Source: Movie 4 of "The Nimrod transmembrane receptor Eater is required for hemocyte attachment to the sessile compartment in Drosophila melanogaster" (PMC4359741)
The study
The authors delete eater, which encodes a transmembrane receptor of the Nimrod family made by Drosophila blood cells (hemocytes), and study the number, location and behaviour of hemocytes in third-instar larvae. Unchallenged larvae have two hemocyte types: macrophage-like plasmatocytes and crystal cells, which are rounded and contain crystals of pro-phenoloxidase.

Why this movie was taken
To examine mature crystal cells outside the larva, in eater1 mutants (this movie) and in controls (companion movie). Two larvae were dissected in 6 µl PBS-0.1% BSA on a glass slide, covered with a coverslip and filmed live, typically less than 2 min after dissection. The larvae carry EaterGAL4, UAS-2xeYFP; BcF6-CFP (crystal cells); msn9-mCherry. CFP was used only to find the crystal cells; the movie is grey-scale DIC, 100x oil objective, one panel. Individual cells are not labelled by type. Scale bar 10 µm. Frame interval and total duration are not given.

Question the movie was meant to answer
How do the hemocytes, in particular crystal cells, look and behave after dissection and exposure to air?

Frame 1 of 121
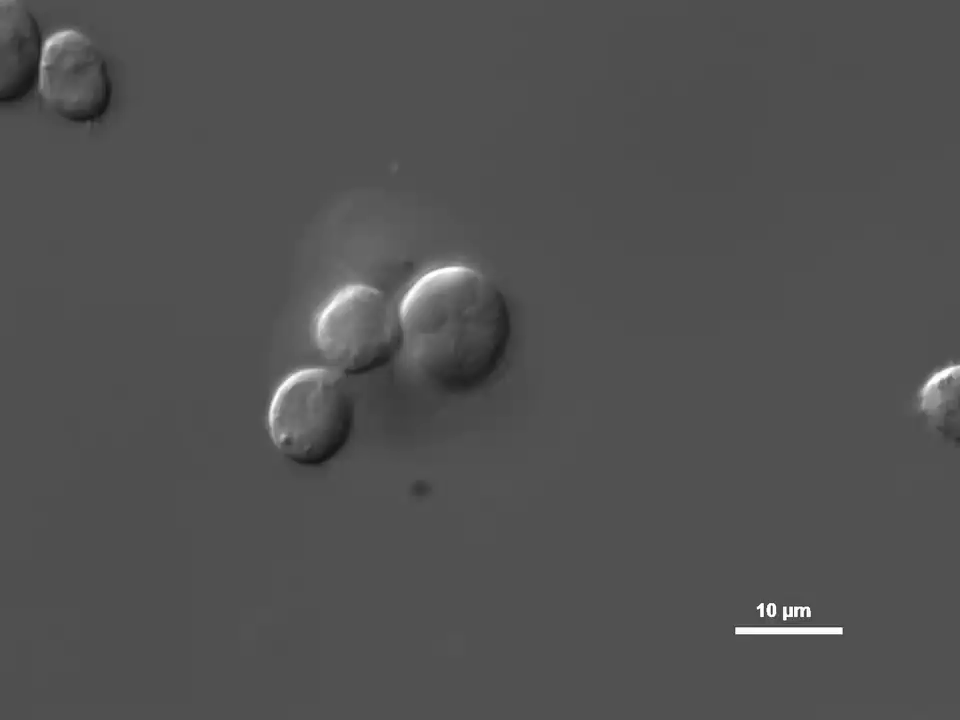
These are blood cells just bled from third-instar larvae into buffered saline, a sudden move from hemolymph to glass and air. Plasmatocytes normally patrol, engulf debris and microbes, and flatten on surfaces by actin-driven spreading. Crystal cells store pro-phenoloxidase as intracellular crystals; in other work, injury makes them rupture and release the enzyme, which once activated drives melanin formation. Eater is a plasmatocyte surface receptor for bacteria, also implicated in adhesion, so the movie asks whether hemocytes without it, and crystal cells in particular, keep their form and rupture response outside the animal.

At this moment the cells are intact and rounded. In the central trio, the largest, about 10 µm across, has a smooth, taut outline, a rounded body inside that is probably the nucleus, and faint angular relief that could be dissolving or out-of-focus crystals. That makes it my best crystal-cell candidate, but DIC alone cannot settle it. Its two smaller neighbours, one with an irregular surface and one with a few granules, are probably plasmatocytes. None has a broad lamella, so they have not spread on the glass, whether from lack of Eater or simply too little time. The hazy relief behind the trio may be an out-of-focus cell or material already released.

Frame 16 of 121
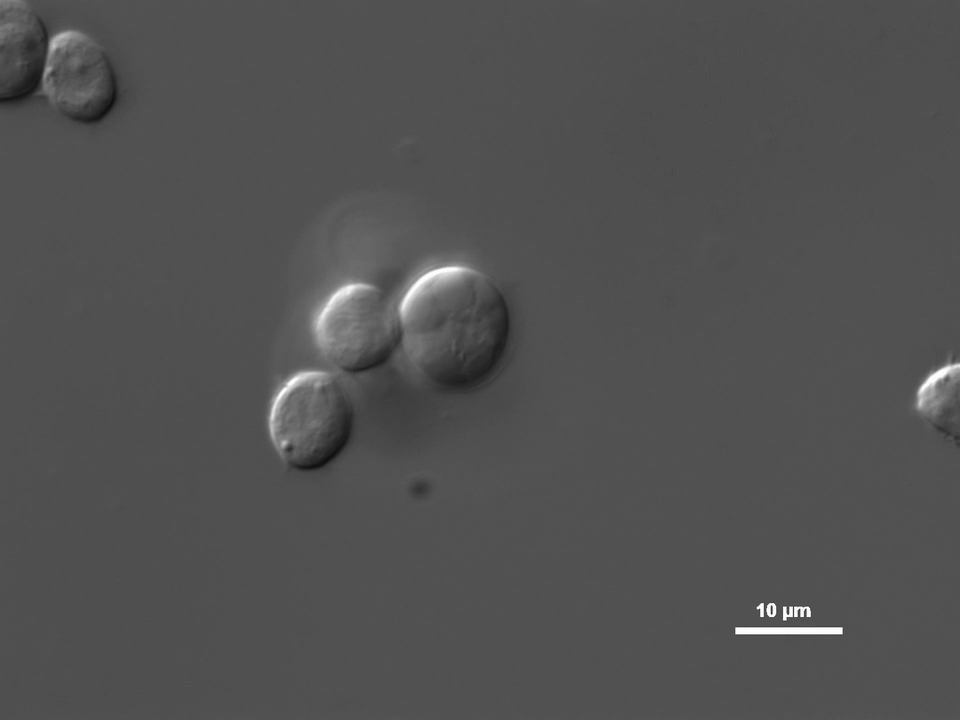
The hemocytes are holding their form: none of them ruptures, blebs or flattens over this interval. The large crystal-cell candidate keeps its diameter and taut outline, so its membrane is still containing its contents and the rupture response, if this is a crystal cell, has not begun. The angular lines near its centre look crisper, but early compression blurred fine detail, so I would not read this as crystals forming or dissolving.

The lowest cell of the trio draws back a fraction of a micron from its middle neighbour, opening a narrow gap, and carries a few short, fine projections, probably filopodia. That suggests an active actin cortex and weak contact, without the broad lamella of spreading, though passive drift could also part the cells.

The haze behind the trio shows a faint curved edge and does not expand or disperse, which favours an out-of-focus cell over released material. The middle cell's irregular surface now looks smoother, so it was weak evidence for a plasmatocyte.

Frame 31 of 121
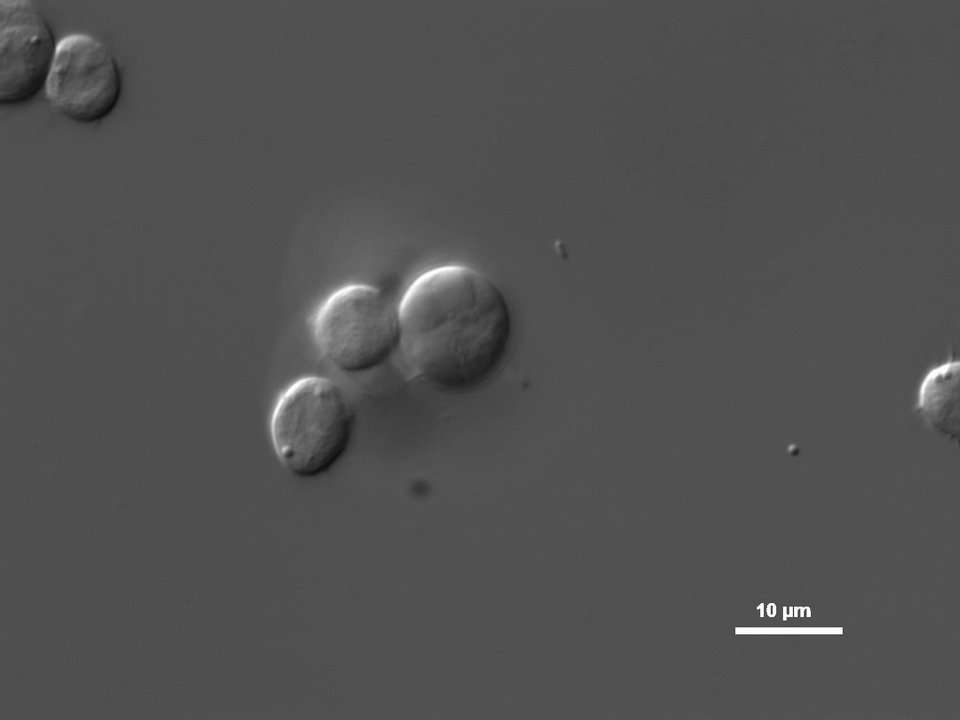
The large crystal-cell candidate still holds its membrane and contents, with no clear change in diameter. A smooth, rounded domain stands out more in its upper half while the angular lines through its middle soften. The nucleus or crystals may be shifting inside, but the plane of focus is probably moving through the cell as well, so I would not call this dissolution or crystal loss. No content visibly leaves the cell, and the small free particles arrive from elsewhere in the buffer.

The lowest cell moves about another half micron from its middle neighbour, widening their gap, as expected if adhesion between them is weak, though drift remains possible. A fine line gradually sharpens beside the base of the large cell, perhaps a thin membrane process or fold.

The curved edge inside the haze fades while the haze outline moves outward by a few tenths of a micron. A body blurs and broadens in this way as it goes further out of focus, so the haze remains most likely an out-of-focus cell or other body at another depth; released material is less likely, because nothing disperses.

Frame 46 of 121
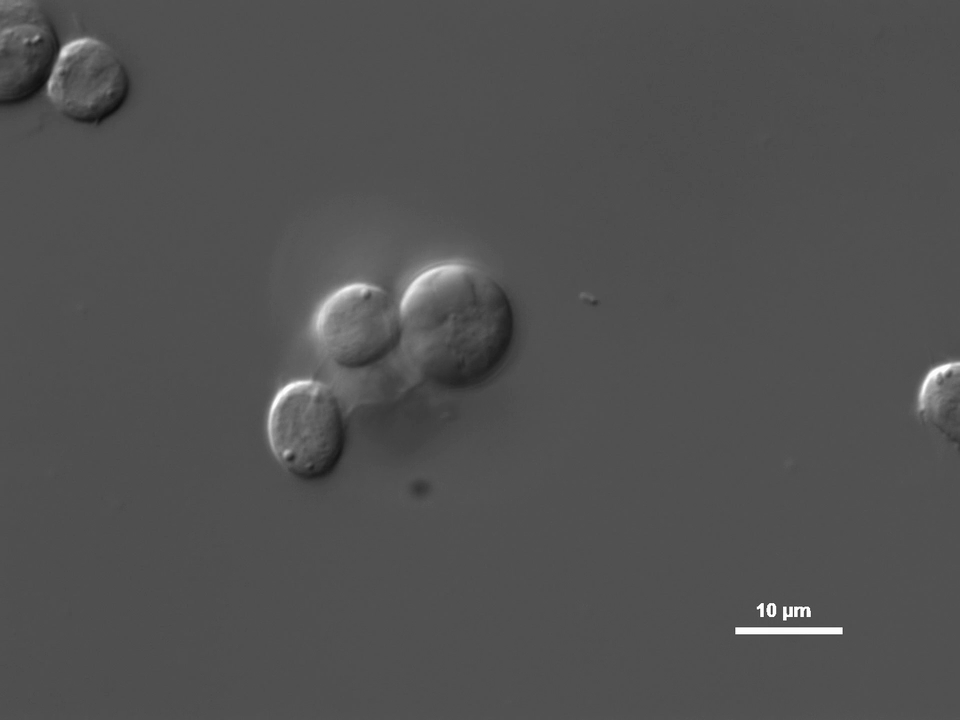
The large crystal-cell candidate is still intact, while a faint, veil-like body comes into view in the space between the three cells. The line at the large cell's base lengthens gradually and, by the end, runs to the lowest cell as the inward-bowed edge of this veil. It could be an actin-supported lamella from one of the smaller cells, or the surface of another cell lying at a different depth. The haze outline broadens by about another micron over the same period, so the focal plane is moving and may be revealing the veil rather than watching it grow. I therefore cannot say that it ties the cells together, and only a real lamella would contradict my reading that these cells are unspread. Meanwhile the lowest cell keeps easing away from its middle neighbour, again by roughly half a micron.

Inside the large cell, the upper smooth domain now shows sharper dividing lines, as packed crystals might, though nuclear or vacuole borders could look similar. This argues against steady dissolution. Its diameter changes little and no contents escape; the small rods tumbling past are probably bacteria in the buffer.

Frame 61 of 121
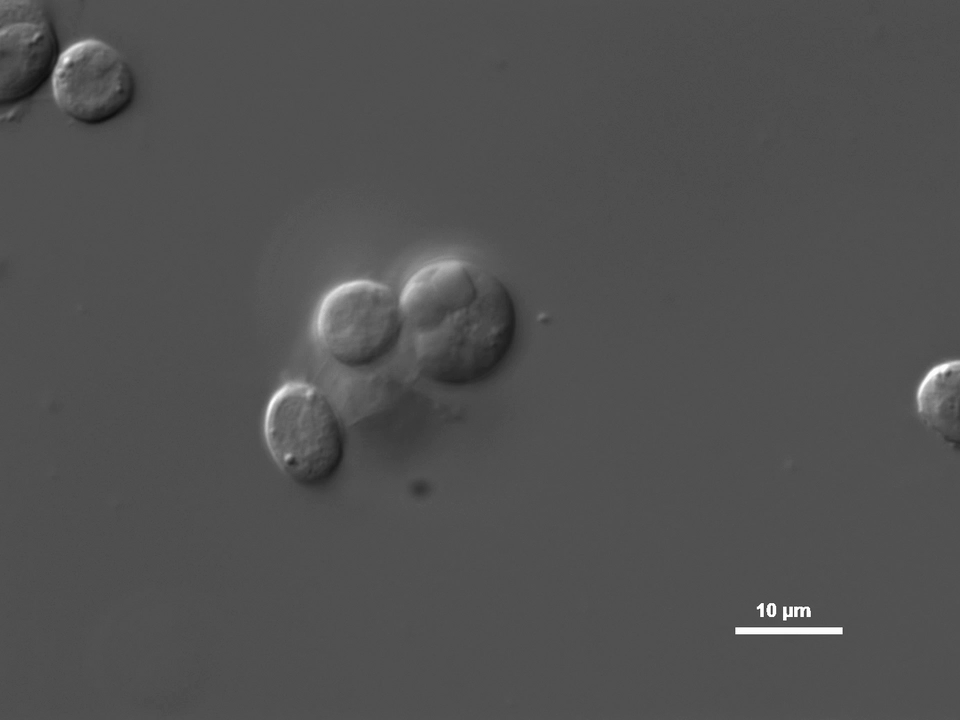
The large cell still holds its membrane and its contents, and its interior now makes a stronger case for a crystal cell. The smooth upper domain gradually resolves into straight-edged blocks with a sharp corner and a diagonal seam, as expected of packed pro-phenoloxidase crystals, while the rest stays granular. This makes my earlier reading of a rounded nucleus less likely. The crystals have probably come into the focal plane rather than newly formed, because a granule in the middle cell fades and the haze outline broadens over the same period. There is no sign that they are dissolving or that the cell is rupturing.

The lowest cell eases outward by roughly another half micron and looks slightly longer, with the veil still reaching it. The veil's edge fades near the large cell, so its attachment there is uncertain. Another hemocyte, in the distant pair, also parts slightly from its neighbour, consistent with weak contacts or gentle flow. None of the rounded cells flattens.

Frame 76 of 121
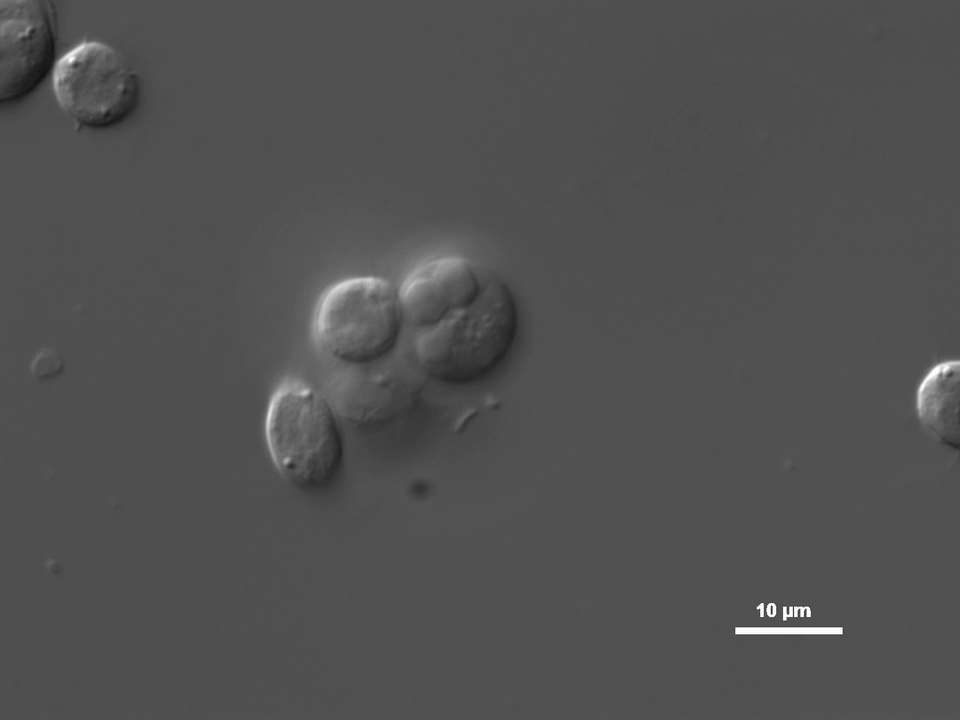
The large cell remains intact, and the blocks inside it become easier to read as crystals. The upper mass resolves into two abutting bodies separated by a seam that ends in a notch; the outer one keeps a straight face and distinct corners to the end of the interval. A third, more rounded body stands out below, beside crisp granules. Straight faces that persist argue against dissolution inside the closed membrane, and packed pro-phenoloxidase crystals fit better than vacuoles or engulfed material, although the lower body alone could be either. Granules also sharpen in the middle cell and the haze broadens further, so the notch and third body have probably come into focus rather than formed. The cell's outline is now about 4% taller than at its narrowest earlier, which could be slight swelling or the focal plane nearing its widest level.

The veil's inward-bowed edge becomes convex, enclosing fine wrinkles and a granule. That tips the choice away from a lamella: it is more probably a fourth cell beneath the trio, thin or collapsed, or a ghost.

The solitary cell of the distant pair shows short spikes, probably filopodia, but does not spread. Rod-shaped particles, probably bacteria, tumble beside the large cell without being visibly captured.

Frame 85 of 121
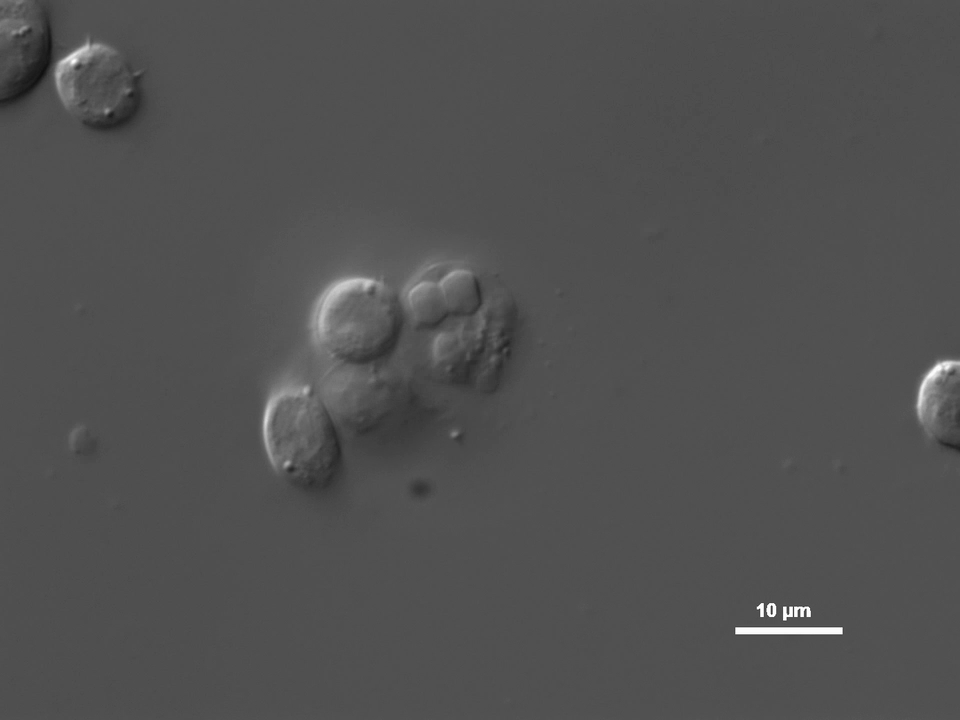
The large cell ruptures, making it a convincing crystal cell and showing that at least one crystal cell without Eater can still burst. It keeps its smooth outline until, between two consecutive frames (81 and 82), the margin facing away from its middle neighbour loses its dense, sharp edge. The relief there falls by nearly a third in that single step and by more than half within the next few frames, as expected when soluble cytoplasm escapes and buffer enters. Specks appear in the buffer beyond this margin; some may be expelled granules, others bacteria already drifting there. A faint outline remains where the margin was, so the membrane has probably opened or become leaky rather than been stripped away.

The two upper blocks stay behind with flat faces and hard corners, while granules collapse into a ragged clump beside them. Rigid, faceted bodies that outlast the cytoplasm around them are almost certainly pro-phenoloxidase crystals, still largely solid just after the membrane fails. The lower body becomes smaller in outline, perhaps starting to dissolve or tilting.

Neighbouring hemocytes stay intact, which argues against general osmotic lysis and favours a crystal-cell-specific response, though mechanical damage to this one cell remains possible.

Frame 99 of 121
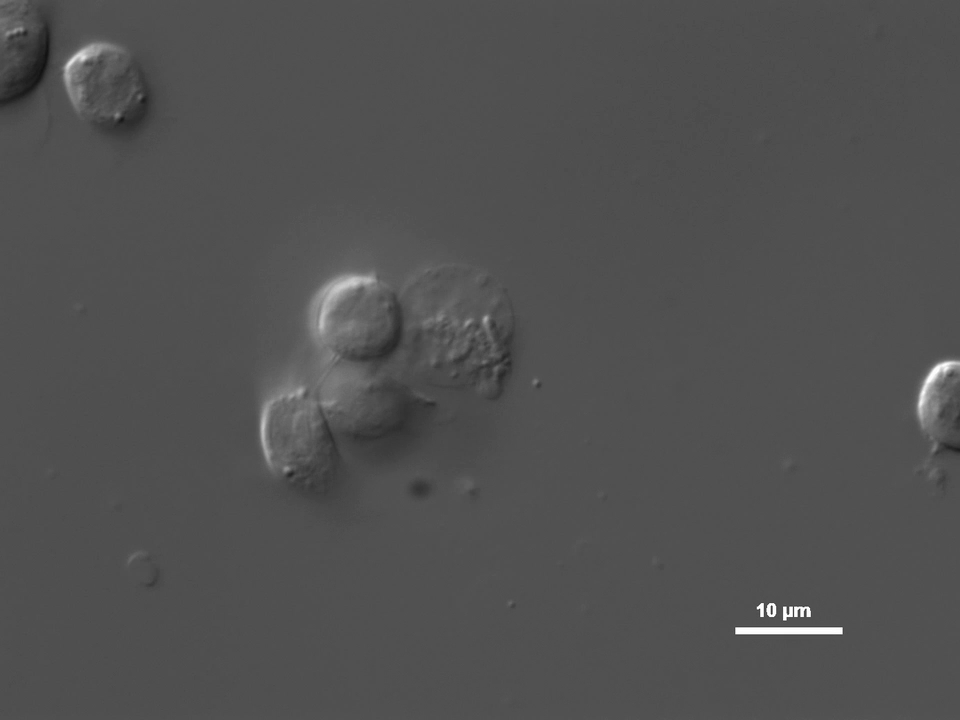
The ruptured crystal cell now loses its crystals, probably by dissolving them, which would complete the release of stored pro-phenoloxidase that its burst began. In other work, massive release needs both rupture of the cell and dissolution of its crystals (PMC4006879). The lower crystal fades first. The upper two follow, the inner before the outer: they lose relief across their whole faces, become pale rings that keep nearly their original size, thin to partial arcs and vanish about fifteen frames after the burst. Fading in place at constant size suggests protein dissolving out from throughout each crystal, perhaps leaving a thin residual skin, rather than crystals being expelled or eroded from the edge. Dilution or changed ions after membrane failure may drive this. No darkening is visible, so these frames do not show melanin forming.

A thin, rounded ghost remains with a nearly complete outline, so the envelope was opened or made leaky without collapsing. The granular clump persists, showing that its contents are not the soluble crystal material.

The neighbouring hemocytes stay intact and unspread. The cell beneath them appears as a lens-shaped body with fine threads toward both smaller cells, favouring a thin, attached cell over my ghost alternative.

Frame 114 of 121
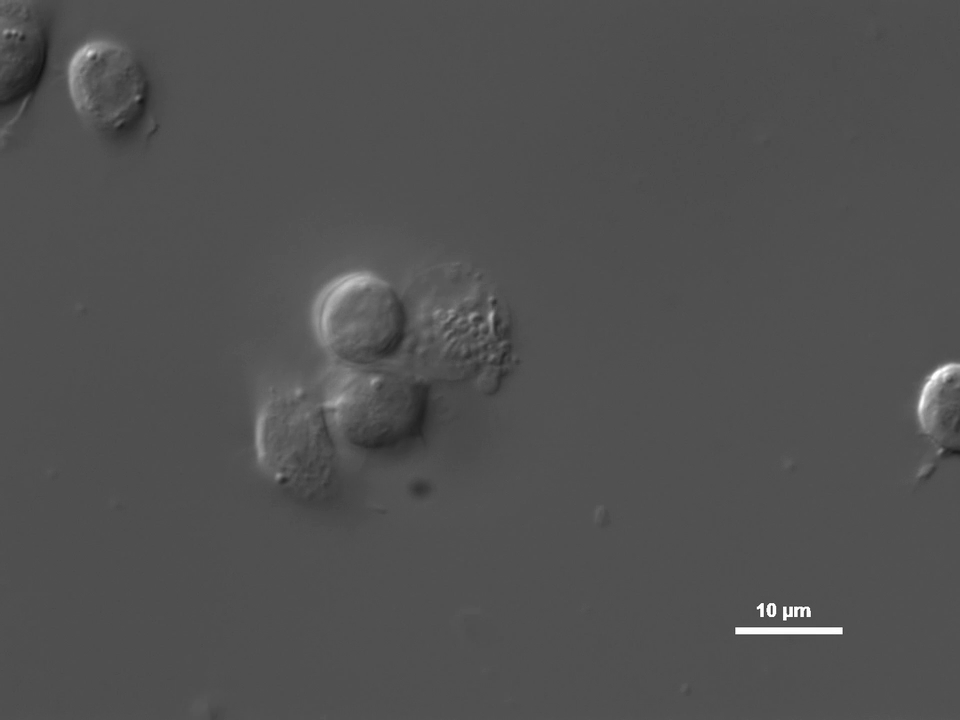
The ruptured crystal cell is now an inert remnant: no crystal reappears, which supports dissolution rather than crystals having simply left focus. Its rounded envelope persists, becoming fainter, while the clump resolves into small, bead-like bodies, probably vesicles or organelles trapped in an insoluble remnant of cytoplasm and nucleus. No darkening appears, so there is still no evidence of melanin formation.

The fourth hemocyte gradually gains a thick, rounded body, and its slender process beside the remnant shortens to a blunt corner. This corrects my picture of a thin cell: it is a full-bodied hemocyte, either rounding up as actomyosin pulls in its extensions or lying at a depth that focus has now reached. The focal explanation must contribute, because the lowest cell loses relief and shows more granules, while fine threads, probably filopodia or retraction fibres, sharpen on the distant pair. I therefore cannot call the lowest cell's change spreading. No second hemocyte bursts.

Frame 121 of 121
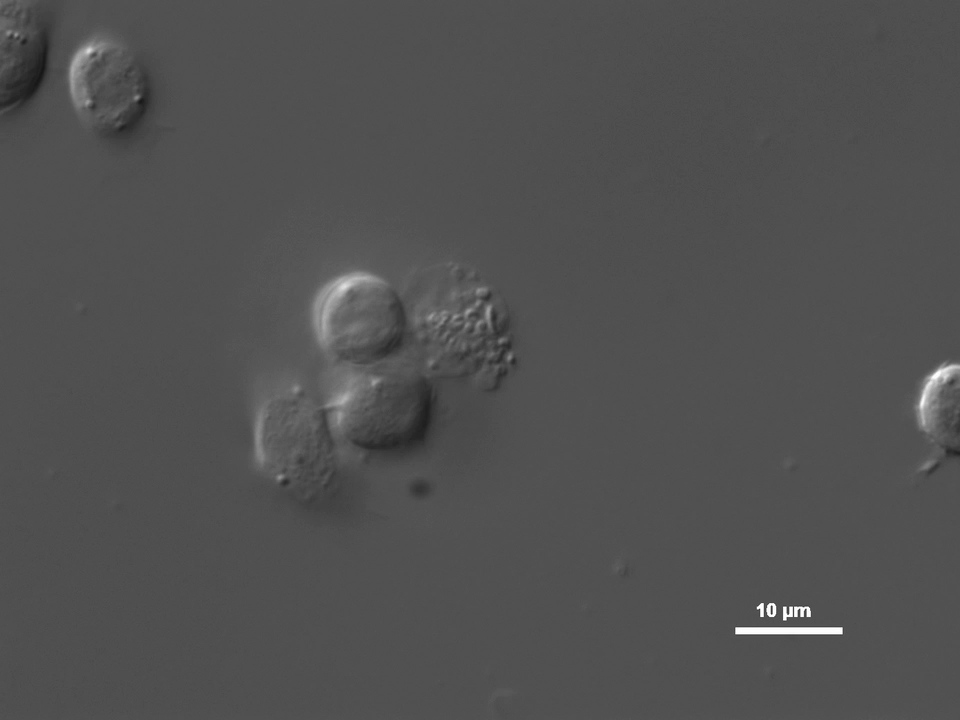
The ruptured crystal cell remains an inert remnant. Its envelope persists as a faint rounded outline that thins along the side facing the fourth hemocyte, while the trapped bead-like bodies become crisper and a few more appear near the far rim. The beads do not dissolve as the crystals did, which fits membrane-bound vesicles or organelles. No crystal returns and no darkening appears, so melanin formation remains unseen to the end.

The fourth hemocyte loses its pointed corner and looks smoother and rounder, still joined to the lowest cell by a fine thread. Actomyosin may be drawing in its extensions, but threads on the distant pair fade over the same interval, so focus drift probably explains much of this.

No other hemocyte bursts or flattens in this movie. One Eater-deficient crystal cell therefore retained both crystal storage and the capacity to rupture and dissolve its crystals; whether its timing is normal requires the control.

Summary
Crystal cells store pro-phenoloxidase as intracellular crystals, mostly of PPO2. In other work, injury makes them rupture, and massive release needs both rupture and dissolution of the crystals (PMC4006879). Here one large hemocyte, about 10–12 µm across, very probably shows both steps. It stays intact from frame 1 to frame 81, growing at most about 4–5% in outline, while faceted blocks become visible inside, partly through focus drift, and keep their straight faces. Between frames 81 and 82 its margin gives way on one side and its soluble cytoplasm apparently escapes within a few frames, leaving hard-edged crystals briefly in place. These fade one after another, probably by dissolving, and are gone by about frame 97, leaving a thin envelope and a granular clump. The clump resolves into bead-like bodies that persist to frame 121. The other hemocytes stay intact and none flattens into a broad lamella, although fine threads connect some of them. A fourth hemocyte becomes clearer beneath the trio, largely through focus. No darkening appears. The frame interval is unknown, so real durations cannot be given.

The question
The movie answers this largely. After dissection the hemocytes are rounded and largely unspread, with short projections or threads. The crystal cell holds its crystals within an intact membrane (frames 1–81), bursts (frame 82) and loses them (by frame 97), leaving a remnant (frame 121). The companion control movie shows the same sequence: a crystal cell with long, straight-sided crystals bursts late in the recording, its crystals disappear within roughly a dozen frames, granular debris remains, and the attached neighbour survives. Eater is therefore not required for a crystal cell to mature, store crystals or burst, as the paper's movie legend also states, adding that rupture in both genotypes usually comes within 2 min of exposure to air. In both movies a crystal cell sits tightly against another hemocyte. One difference deserves counting: control hemocytes put out longer, radiating threads on the glass, while those here show fewer and shorter ones. In other work eater1 hemocytes given 30 min on glass cover about half the normal area yet still make narrow filopodia (PMC6852320). Only one cell bursts per movie, identity here is inferred from crystals and behaviour rather than visible CFP, and frame intervals may differ, so rates and frequencies cannot be compared. Air exposure was not varied, so it cannot be named as the trigger.

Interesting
First, the crystals outlast the membrane failure, then fade at nearly constant size here, whereas in the control one long crystal visibly shortens and rounds off. Dissolution may thus depend on crystal size or packing. In other work, PPO2 crystals in living cells dissolve when intracellular pH is lowered, and eater1 larvae have a smaller share of PPO2 in crystal form (PMC11236712). I am moderately sure of dissolution, since focus also drifts. Permeabilising crystal cells in buffers of different pH, salt and protein content, with tagged PPO2, would test this.

Second, one cell bursts while touching neighbours survive, in both genotypes. This suggests a crystal-cell-specific response, but local mechanical damage is possible, so confidence is moderate. Filming many cells with calcium and membrane-permeability dyes, with or without blocking JNK or caspases, would separate these explanations.

Third, bead-like bodies remain after the crystals vanish. They may be vesicles or mitochondria held in residual cytoskeleton, so rupture might release enzyme while retaining organelles. Their persistence is fairly certain; their identity is a guess. Mitochondrial, lysosomal and actin markers, or correlative electron microscopy, would identify them.

